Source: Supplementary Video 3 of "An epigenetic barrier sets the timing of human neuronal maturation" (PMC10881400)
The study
The authors make cortical neurons from human pluripotent stem cells, with neurogenesis synchronised across the culture, and test whether briefly inhibiting chromatin regulators in the progenitors, before neurons form, affects how the neurons later mature.

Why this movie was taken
It is the vehicle control for the inhibitor movies. WA09 (H9) progenitors received 0.04% DMSO from day 12 to day 20, which was then washed out. Neurons were infected at day 25 with lentivirus encoding the calcium sensor GCaMP6m (brighter when calcium rises) and filmed live at day 40, with no stimulation described. Single field of view, epifluorescence, 10× or 20× objective. Intensity is shown in false colour, apparently from dark blue (low) through cyan, green and yellow to red and white (high). Frames were recorded about every 200 ms; 800 frames are played at 20 per second. The printed clock runs from 00:00 to 03:12, read as min:s. No scale bar.

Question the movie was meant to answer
What spontaneous calcium activity, if any, do these control neurons show at day 40, in single cells and across the field?

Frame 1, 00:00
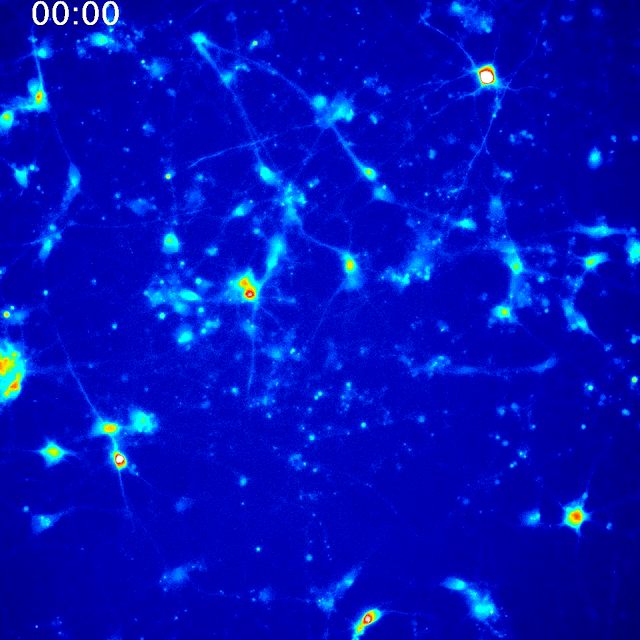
These are human cortical neurons about three weeks after their progenitors received vehicle alone, so they show the unaltered pace of maturation. In such neurons, depolarisation opens voltage-gated calcium channels. Calcium enters the soma and neurites, with possible additions from internal stores and glutamate receptors, and pumps and exchangers then clear it. GCaMP6m reports this as a fast rise and a decay lasting up to seconds, so frames about 200 ms apart can catch transients but not separate closely spaced spikes. Human neurons mature slowly, and the test is whether these fire unprompted at day 40 and, if so, singly or together. Shared timing would suggest synaptic or other coupling.

The neurons have already built polarised shapes: some somata are spindle-like with one or two long processes, while others, including a very bright cell, extend several branching neurites. Many processes cross or reach neighbouring somata, but contact does not prove working synapses. Most somata are dim, and only a handful are very bright. That spread could reflect calcium, unequal lentiviral expression, or cell thickness and clumping; some bright cells might be calcium-overloaded and unhealthy. One frame cannot separate these, so activity must be judged by each cell's change from its own baseline.

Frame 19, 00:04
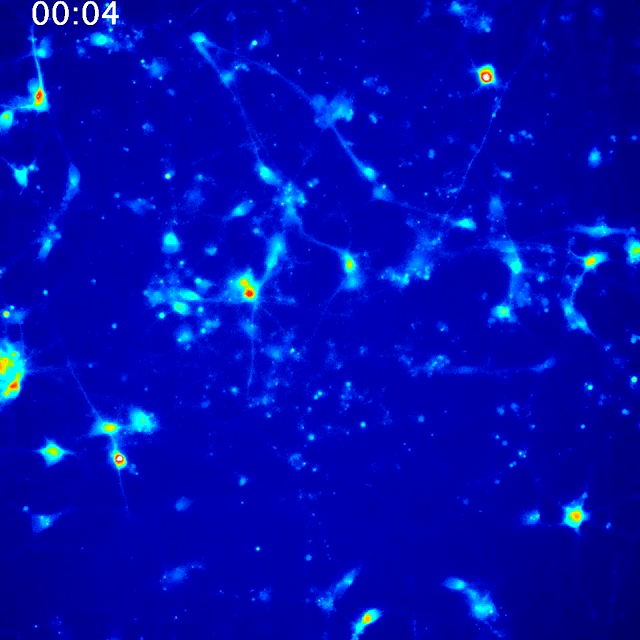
Several neurons are already changing their calcium unprompted, some within about a second of each other. The upper neuron of the lower-left pair, the star-shaped neuron beside that pair, and a small soma just below the brightest cell of the crowded cluster left of centre all peak near 00:02 and then fall. A soma in the bright clump at the left edge peaks slightly earlier, and another small soma in the crowded cluster is highest near 00:03. A neuron at upper left and one near the right edge end brighter than they began. These rises are probably brief depolarisations opening calcium channels, though store release could contribute.

The very bright multipolar neuron at upper right instead loses signal over these seconds, most obviously in its fine neurites, because its soma starts at the top of the display scale. It was probably recovering from a transient that began before filming, with thin processes clearing calcium faster because of their high surface-to-volume ratio. That argues against fixed overload. The background also fades slightly, so bleaching may add to this.

Most somata stay near baseline, so there is no field-wide event. The near-coincident peaks could reflect shared input, but one instance could be chance.

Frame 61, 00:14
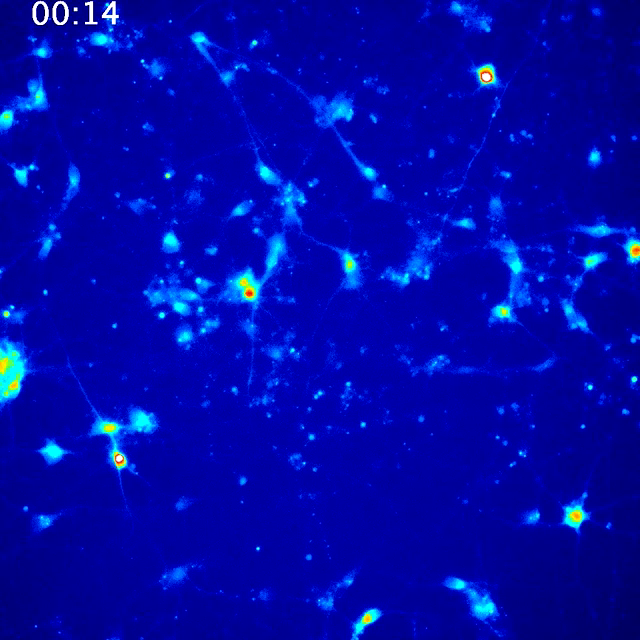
Several neurons now fire repeatedly rather than once, and some rise close together. By 00:05 small somata in the crowded cluster and just below its brightest cell have brightened, along with one of the paired lower-left neurons and the multipolar neuron at lower right; most then fade over several seconds. Shared synaptic input could explain this overlap, but so could chance. The star-shaped neuron nearby is dim at that moment and rises and falls at least twice on its own schedule, so the field is not firing as one.

The upper-right neuron regains signal, dips near 00:09 and rises again, which further weakens fixed overload. The upper-left neuron instead declines over about ten seconds, its long process fading too. That is slow for a single spike, so it probably follows a burst or prolonged depolarisation, or reflects slow clearance. The right-edge neuron is high again by 00:14 while its neighbour has fallen. Most somata remain quiet.

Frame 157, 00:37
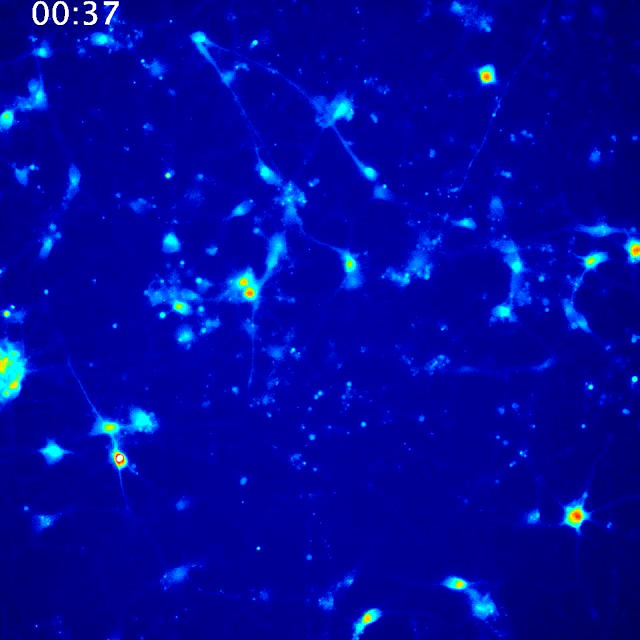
The active neurons keep cycling, and several go low together before refilling. Near 00:22–00:23 the upper-right neuron, both cells of the lower-left pair and several somata of the crowded cluster are all low; between 00:23 and 00:26 they rise nearly in step, the upper-right cell's fine neurites lighting up too. Calcium that invades the neurites along with the soma fits electrical depolarisation better than a purely somatic store release, and repeated recovery all but rules out fixed overload or bleaching for this cell.

Other neurons join later or not at all. The lower-right multipolar neuron climbs at 00:26–00:29, and the spindle-shaped bottom neuron makes its strongest surge so far at 00:28–00:31, its processes lit as well. The star-shaped neuron bursts most clearly near 00:36. By 00:37 the upper-right cell has fallen after a mostly high spell with one dip near 00:29, while the lower-right one remains high. A joint low followed by a joint rise suggests shared input to some of these cells, though independent rhythms could also align once. Plateaus lasting several seconds probably reflect bursts, although GCaMP6m's slow decay lengthens them. Most somata remain quiet.

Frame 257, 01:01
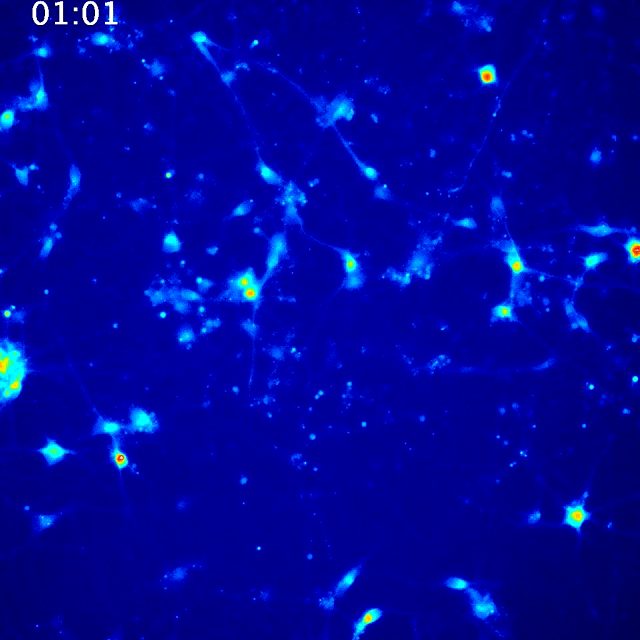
A large minority of the active neurons now rise together. Near 00:50, after a shared low, calcium climbs within about a second in the upper-right neuron, the upper cell of the lower-left pair, several somata of the crowded cluster, the dim elongated bottom cell and others: about 14 of 31 active cells, more than chance overlap of their separate rhythms would give. They lie far apart and quiet cells do not brighten with them, so shared synaptic input is more likely than a change in lighting. In other human cortical cultures synchronous transients need AMPA and NMDA receptors while asynchronous ones persist without them (PMC4582178), but nothing is blocked here.

The upper-right neuron is high from about 00:39 to 00:46, then bursts at 00:52 and again at 00:58, with lows near 00:50 and 00:56. Such uneven spacing gives no sign of a fixed timer. Its neurites light up at the peaks, as does a thin, distant process that may be its axon.

Participation is partial: the spindle-shaped bottom neuron peaks at 00:41, then falls straight through the joint rise, and the right-edge neuron, high at 00:49, is falling by then. In a right-of-centre pair, the lower soma rises by 00:53; the upper one, flat until now, fires at 00:58 and 01:01 with its neurites lit. Coupling is possible, but one sequence cannot show it.

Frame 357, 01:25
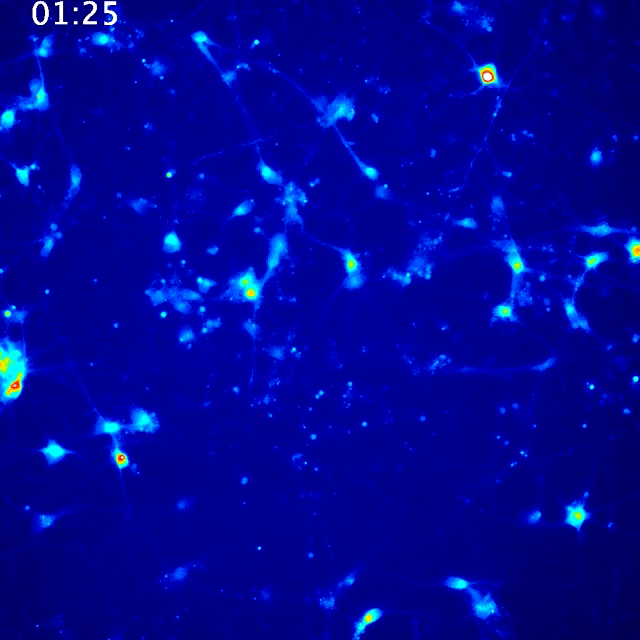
Several neurons rise together again near 01:08: the upper-right neuron, both cells of the lower-left pair, the lower-right multipolar neuron, a soma in the bright clump at the left edge, and somata in and just below the crowded cluster. These include most of the cells that rose together at 00:50, which makes recurring shared synaptic input more plausible than chance.

The upper neuron of the lower-left pair then repeats about every six seconds, peaking near 01:10, 01:16 and 01:22, and the clump soma peaks near the same times, at 01:10, 01:15 and 01:21. The star-shaped cell fires near 01:04, 01:10 and 01:19, so it meets them clearly only at 01:10 and otherwise keeps its own irregular schedule. Neighbouring cells therefore need not share the same drive.

The upper-right neuron reaches a low at 01:07, joins the joint rise, and stays high until about 01:20, probably because its burst was prolonged, though its soma is at the top of the display scale and smaller changes would be hidden. It dips at 01:23 and is rising again at 01:25 with its neurites lit. The lower-right neuron peaks strongly only at 01:09. Most somata barely change: coordination is real for some cells but partial.

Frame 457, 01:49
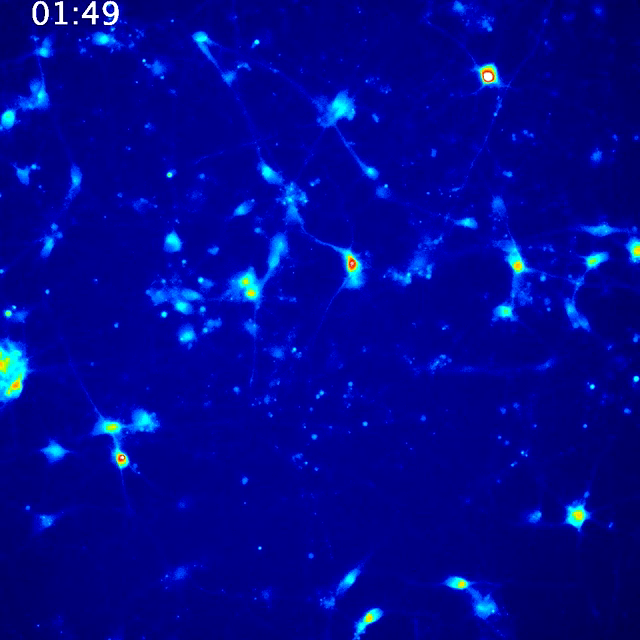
A second wide joint rise comes near 01:35. Both cells of the lower-left pair, the upper-right and lower-right neurons, somata in and below the crowded cluster, the left-edge clump soma and others, again about 14 of 31 active cells, gain calcium within roughly a second. The star-shaped cell, which peaked at 01:30, stays low throughout. The same scattered set is recruited again, which fits shared synaptic input to a subset of neurons.

The lower-right neuron adds this to a level already raised at 01:29–01:32: it climbs in two steps to a peak near 01:37, lights up several long neurites, and loses about two-thirds of the rise by 01:49. Stepwise filling probably reflects bursts arriving faster than pumps and exchangers can clear the calcium.

The central neuron, flat for almost a minute and a half, becomes active: a small rise near 01:29, a surge at 01:42 and a larger one at 01:47. It may have received new input or drifted to a more excitable state. The bottom-edge cell bursts at 01:30 and 01:43, while the spindle-shaped bottom neuron rises at 01:27 and again from 01:38, its process included. The upper right-of-centre pair neuron peaks near 01:39. These cells are out of step with each other and with the joint rise, so there is no field-wide burst.

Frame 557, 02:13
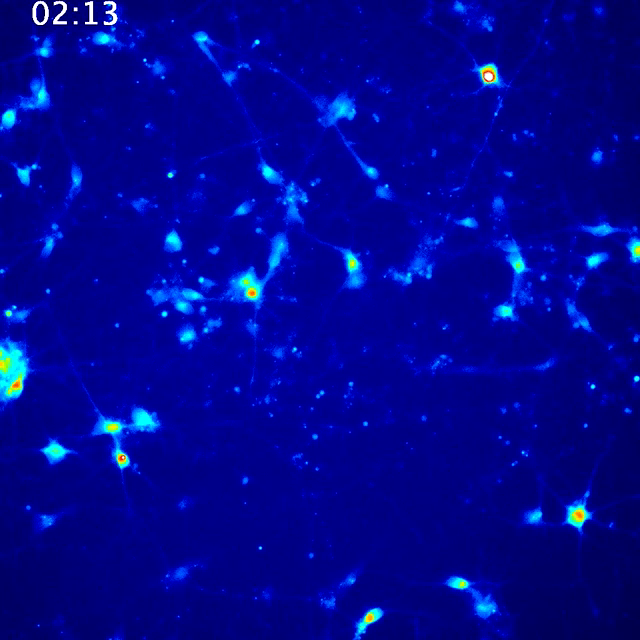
The star-shaped neuron fires irregularly: its calcium peaks near 01:55 and 01:57, then 02:04 and 02:10, with gaps of roughly three to seven seconds. That spacing fits irregular synaptic input or clustered spiking better than a steady pacemaker.

The coupled group rises together again at 01:53–01:55, when the upper lower-left neuron, crowded-cluster somata and the lower-right neuron brighten, and near 02:08, when both lower-left cells join the lower-right neuron and cluster somata. The star cell rises at both moments, but its strong 02:04 burst has no such company. The lower-right neuron drains to a low at 02:06–02:07 between these events, then surges by 02:10, lighting up several long neurites, so its large bursts arrive with the group.

The upper-right neuron is low at 01:56, makes a short burst at 01:58, falls to a trough at 02:02 and has refilled, neurites included, by 02:06. The central neuron makes one more small rise at 01:51, then clears calcium gradually and stays low, its lower process fading. In the right-of-centre pair, the lower soma peaks at 02:01 while the upper declines, so they are not locked together. Most other somata stay quiet.

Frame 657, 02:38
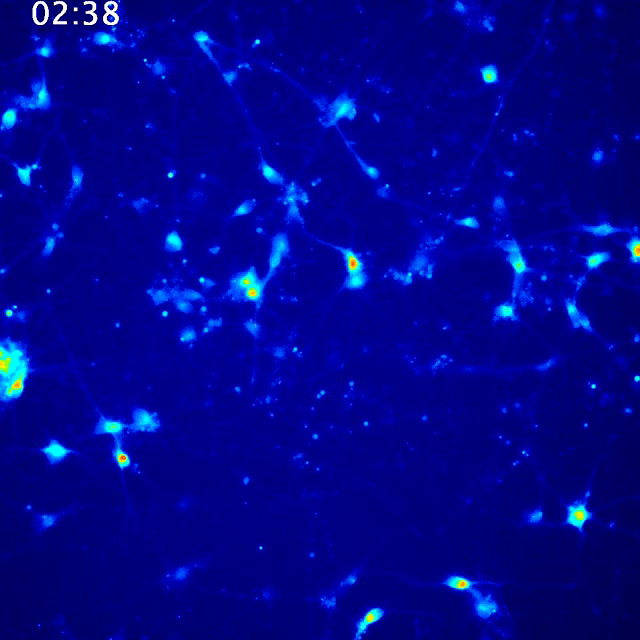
The central neuron makes its largest calcium rise so far, about 26 seconds after its last small rise at 01:51. It starts near 02:17, steps up again at 02:20–02:23 with its processes lit, stays near its maximum until about 02:28, then clears slowly, losing half its signal in several seconds. Stepwise filling of soma and neurites suggests a sustained train of electrical bursts, followed by slow extrusion or buffering.

The upper-right neuron bursts three times about five seconds apart, with peaks near 02:22, 02:27 and 02:31, before draining to a low at 02:38 as its fine neurites fade from view. Closely spaced bursts and then silence fit clustered firing rather than a steady rhythm.

The star-shaped neuron fires near 02:17, 02:20, 02:27 and 02:30. The lower-left pair rises at 02:17, lighting up the upper cell's long process, and its upper cell peaks again at 02:22 and 02:28. Two of these coincide with the star cell, but both fire so often that such matches are expected by chance. The lower-right cell bottoms out at 02:34 and jumps by 02:36, when crowded-cluster somata and the upper lower-left neuron also rise. A dim cell near the bottom left brightens at 02:23–02:25. Activity again spreads through part of the active population only.

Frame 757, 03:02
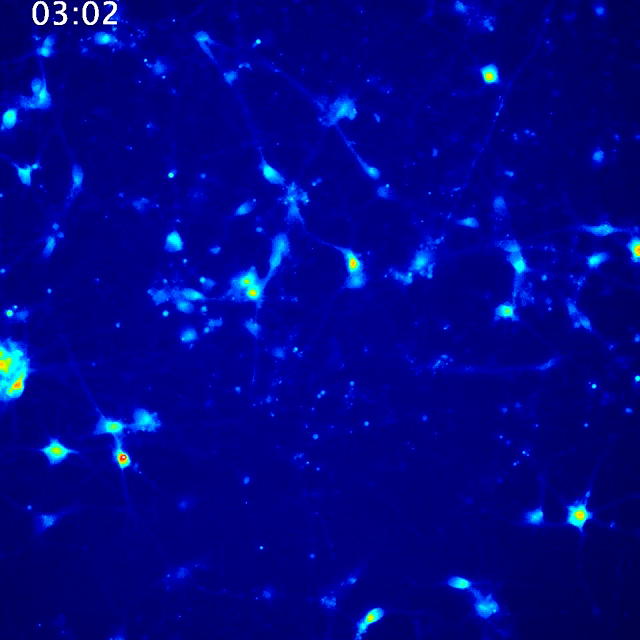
Calcium rises overlap widely early in this stretch. At 02:41–02:45 the upper-right, lower-right, bottom-edge and central neurons all climb, the bottom-edge cell peaking at 02:42, the upper-right near 02:44 and the central neuron at about 02:45. At 02:45–02:46, as the upper-right cell is falling, about 12 of 31 active cells rise within a second, including the lower-left pair, crowded-cluster somata, the left-edge clump soma, and the spindle-shaped and dim elongated bottom cells. This is another joint event in the group that rose together before, so shared synaptic input remains the likelier cause, though a wider circle joined this time.

The upper-right neuron then empties by about 02:51, stays quiet for several seconds, and bursts again at 02:58 with its fine neurites lit. Neither the central nor the bottom-edge neuron follows that burst; the central one clears slowly through 03:02, which points again to slow extrusion or strong buffering in that cell.

The star-shaped neuron keeps firing every few seconds, near 02:44, 02:49, 02:54 and 03:00. The ragged, dim cell right of the central neuron fills by 02:50 and more fully at 02:54–02:57, then falls and partly refills by 03:01. It has made similar transients throughout, so activity in this cell or in processes crossing it is likelier than a single stress event.

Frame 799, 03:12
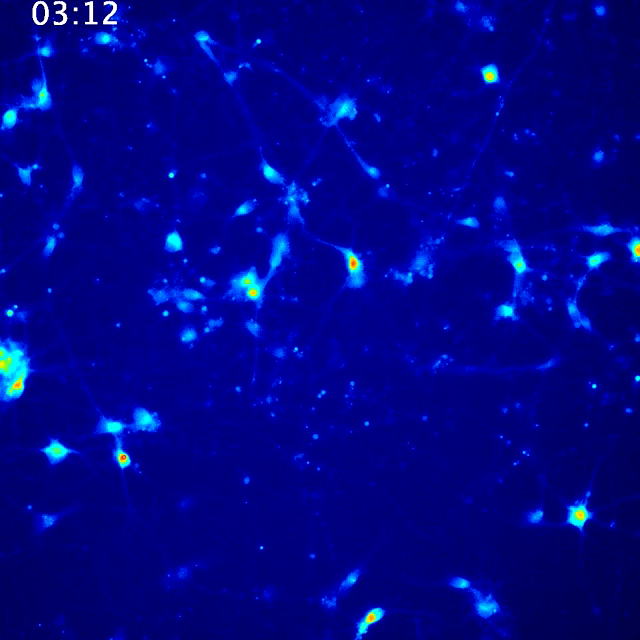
The upper-right neuron fires two bursts close together, its calcium peaking near 03:04 and 03:08 with a partial fall at 03:06, then returning toward its 03:02 level by 03:12. Its gaps have ranged from a few seconds to about 15, so irregular synaptic input or clustered spiking is as likely as an intrinsic timer.

The central neuron refills by 03:08–03:09, about 24 seconds after its last maximum, and has declined only slightly by 03:12. The upper right-of-centre pair neuron climbs in steps from 03:02 to 03:09. The bottom-edge cell is low at 03:06 and peaks at 03:10, when its dim elongated neighbour is also brightening. By 03:12 an upper-left neuron and two right-side cells have gained calcium too, processes included, while the star-shaped neuron has declined. The ragged cell drains until 03:08, then refills briefly.

The control culture therefore shows spontaneous, repeated activity in a minority of neurons. Some rise independently, while a scattered subset, chiefly the lower-left pair, crowded-cluster somata and, less tightly, the lower-right neuron, repeatedly rises together beyond chance, without a field-wide burst. That fits a partly connected, immature network, though blocking transmission would be needed to prove synaptic coupling.

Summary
These human cortical neurons, from vehicle-treated progenitors, generate their own calcium signals at day 40. Depolarisation probably opens calcium channels, bursts add up into rises lasting seconds, and pumps and exchangers then clear the calcium. GCaMP6m's slow decay lengthens what we see, and individual spikes are not resolved.

By 00:04 several neurons were already active. The star-shaped neuron and the upper neuron of the lower-left pair fired about every five to six seconds, irregularly. The upper-right neuron burst at uneven intervals, mostly 5–15 seconds, with its neurites lit at its peaks. The lower-right neuron made slower cycles, with large peaks at 01:37 and 02:10. The central neuron was flat until 01:28, then surged at 01:42–01:47, 02:21–02:28, 02:45 and 03:08. Against this irregular firing, scattered cells rose together within about a second, most widely at 00:50, 01:35 and 02:45, when 12–14 of 31 active cells joined. Most somata stayed near baseline throughout, while slow background fading was probably bleaching.

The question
Control neurons do show spontaneous activity at day 40: about a third of the bright soma-like objects (34 of 89, some of them debris) make calcium transients lasting one to several seconds, most of them repeatedly. Comparing 00:37, 01:25 and 02:38 shows this for the upper-right neuron, which is low, high, then low, while the central and spindle-shaped bottom neurons are brightest at 02:38. Across the field, a subset is coordinated: joint rises exceed what the same cells give when their traces are shifted at random, and quiet cells do not brighten with them. No event recruits even half of the active cells within a second, whereas in the study's day-70 movie all active cells can rise together.

The movie answers clearly for single cells and shows partial coordination, but not its mechanism. One field cannot give a reliable active fraction or degree of synchrony; the study's untreated day-40 field has more active cells but no joint rise above chance. This control alone cannot show what the inhibitors change.

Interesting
1. The upper neuron of the lower-left pair rises in step with somata in the crowded cluster well above it, and less tightly with the lower-right neuron across the field, but not with the star-shaped neuron right beside it. They probably share synaptic input that the star cell lacks. I am confident of the coordination, moderately so of the cause, since overlapping out-of-focus processes could add to it. In other human cortical cultures AMPA and NMDA receptor blockers abolish synchronous but not asynchronous transients (PMC4582178); the same test, or paired recording, would decide.

2. The central neuron takes about 7 seconds to lose half its signal, against 1–3 seconds in many cells sharing the field. It could have prolonged bursts, weaker calcium extrusion or more sensor buffering its calcium. I am confident of the slowness, not the cause. Patch recording during imaging, tetrodotoxin, and comparing decay with GCaMP level would separate these.

3. Many labelled somata with processes stay quiet, and the central and upper right-of-centre pair neurons were silent for about a minute or more before firing repeatedly. Some quiet cells may therefore be capable but waiting for input, while others are less excitable or unhealthy, even though neurogenesis was synchronised. I am fairly confident of the difference in activity, not its source. Longer filming, potassium chloride or glutamate challenge, a viability dye, and afterwards staining for neuronal subtype would test this.

